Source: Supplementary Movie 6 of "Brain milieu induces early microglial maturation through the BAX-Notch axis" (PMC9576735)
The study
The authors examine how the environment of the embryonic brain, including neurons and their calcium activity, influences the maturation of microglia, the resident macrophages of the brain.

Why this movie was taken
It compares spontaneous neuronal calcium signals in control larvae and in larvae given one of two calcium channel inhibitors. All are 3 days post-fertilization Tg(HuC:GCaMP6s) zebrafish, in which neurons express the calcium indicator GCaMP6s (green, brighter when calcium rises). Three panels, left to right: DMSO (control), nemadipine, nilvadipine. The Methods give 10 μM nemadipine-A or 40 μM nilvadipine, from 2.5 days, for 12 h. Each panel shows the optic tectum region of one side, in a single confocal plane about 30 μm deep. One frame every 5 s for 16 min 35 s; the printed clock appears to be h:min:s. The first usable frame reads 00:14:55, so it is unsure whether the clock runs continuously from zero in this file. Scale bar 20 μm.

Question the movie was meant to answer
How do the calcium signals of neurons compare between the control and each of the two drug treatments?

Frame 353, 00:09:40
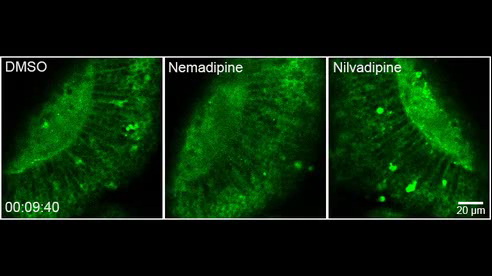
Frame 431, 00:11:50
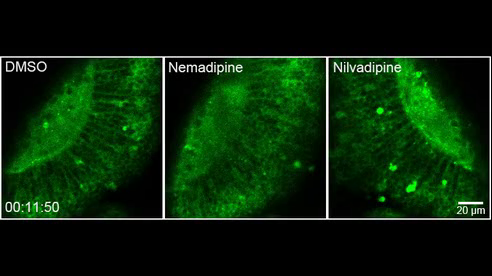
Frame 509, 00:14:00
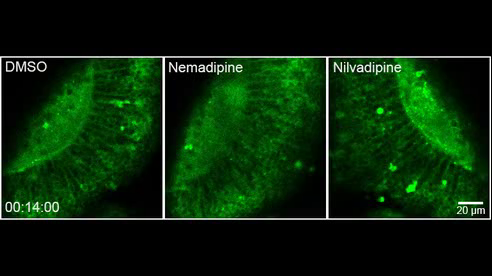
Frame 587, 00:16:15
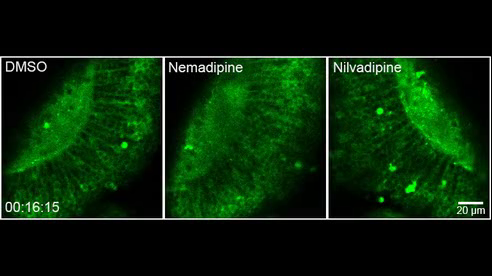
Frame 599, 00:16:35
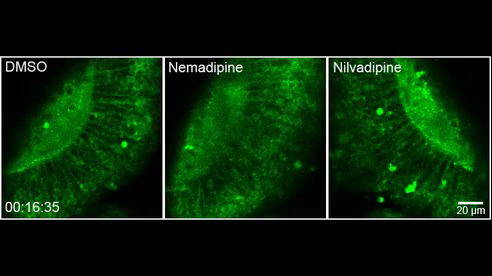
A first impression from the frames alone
Neuronal remains lie around an unlabelled pocket, are lost one by one, and the last one moves along its edge. Seen: a filled cell rounds up, notches and breaks into several bright bodies by about 8:55 to 9:40. In the close-ups these bodies form an arc around a dark pocket. They then vanish in turn, from a cluster to one body by about 10:45. That body is almost still for minutes, shifts about 3 µm along the pocket between 14:30 and 14:55, and dims to near nothing. Known: apoptosis is common in the tectum at 3 days, microglia clear the corpses, and GFP-based reporters lose signal in acidic compartments. Inference: the pocket is the negative image of a microglial cell or its phagocytic cup, so this neuron-only recording also captured clearance, with a long delay for the last piece. Rupture or drift out of the plane could look similar.

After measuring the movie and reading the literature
Dying neuron's fragments are drawn towards dark gap
In one control fish a bright, probably dying neuron breaks into pieces that fade in turn, and its last piece and one other bright body both end beside the same dark unlabelled gap, which may be a microglial cell clearing debris but cannot be identified because only neurons are labelled.

The tests that would identify a phagocyte, a microglial label, a death or pH marker, and depth, cannot be run on this panel. What follows is one event in one fish.

A saturated round cell in the control tectum notches at about 8:10 and becomes an arc of three or four bodies by 9:15-9:50. Their light falls in steps until, by about 11:00, one clear body remains. Tissue drift is about 0.1 px, so this part stands.

The last body is not simply still. It drifts 4.9 µm, rests from about 12:45 to 14:25, moves 4.6 µm in half a minute and stops. It loses 24% of its light before this arrival and 60% of the rest afterwards, with little change in width. The 'pocket' is two things: a small dark spot in the arc, fixed from the first minute, so not a forming cup, and a larger dark region, about 18 by 8 µm, also there from the start. The last body ends at the larger one's edge.

A second body, missed at first reading, moves about 8 µm from another side to the same region while it rounds up and brightens. Of 11 bodies tracked in this panel, 2 moved more than 5 µm and both ended there. Against a general rule, in nemadipine 3 of 7 moved and none approached a dark region; across the nilvadipine and two Movie 4 panels 1 of 25 moved.

The dark region loses about half or more of its original dark area by 10.8 min, more than nearly all controls, but later some controls change as much and the patch change is modest. This is suggestive at most.

I favour death by fragmentation (about 80%) with pickup by an unlabelled phagocyte, probably an amoeboid microglial cell (about 50%). The source paper fits: slow, phagocytic microglia at this age and a sustained GCaMP signal in annexin-V neurons. But early pieces vanish more than 5 µm from the region and may leave the plane; dimming before arrival points partly to calcium loss or leakage; a vessel or other glia remains possible.

The paper does not describe this event in the parts read, including Supplementary Fig. 6, which plots the experiment. Microglial uptake of dying tectal neurons is already well shown with both cells labelled, as is loss of fluorescence after uptake. What is left is a compatible view in a neuron-only calcium recording: ordinary biology, of modest interest.

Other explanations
(1) Pieces leave the plane or tilt in depth: about 50% for the early pieces, which vanish without a path; about 20% for the last, whose position and width change little while it loses half its light, though width rises to 1.74 px at the end. (2) The gap is a vessel, unlabelled glia or progenitor, or a space, with bodies moved by radial glia or passively: about 35%. For: it is present and stable for the first 8 min, other regions are as dark, and its reshaping is not unique. Against: 2 of 2 moves to it, at separate times. (3) Dimming from falling calcium, leakage or bleaching, not acid: cannot be separated, and the loss before arrival favours a share of it. (4) Live activity: unlikely for the fragmenting cell; possible for the early, weak phase of the second body. (5) Drift or spliced frames: rejected. Display saturation hides the main body's true intensity before break-up.

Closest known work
Nearest: PMC9674339 (passages opened): labelled microglia in zebrafish tectum at about 3 dpf engulf secA5-BFP dying neurons at branch tips or soma, one at a time. Same tissue, age and process; differs in having both cells labelled and no GCaMP. What is left as new: only that a neuronal GCaMP recording shows a compatible sequence with the supposed phagocyte as a dark shape. PMC4553390 (passages opened): spinal microglia take up debris of laser-ablated neurons and its fluorescence disappears. PMC7612538 (passages opened): fly macrophages, fragmenting corpses, uptake about 5-7 min, acidification about 25 min, GFP quenching. PMC10820749 (passages opened): Müller glia split and pass corpses to microglia in zebrafish retina; supports a glial rival. PMC13125305 (passages opened): corpse acidification in tectal microglia.

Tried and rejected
Drift or splices. Forming cup at the small pocket: fixed from the start. Gap unusually dark: no. Gap reshaping unique: not upheld with more controls and brightness correction, so my earlier comparison with four regions was too favourable. Fading only after arrival: not upheld, 24% lost before. Repeat in nemadipine: bodies move but 0 of 3 to a dark region. Movie 4 annexin channel as a positive control for phagocyte shadows: green too damaged there. Body counts between panels as a test of bax dependence: display scaling differs and edge hits occur. A first wider census included label letters and panel borders; a check excludes them.

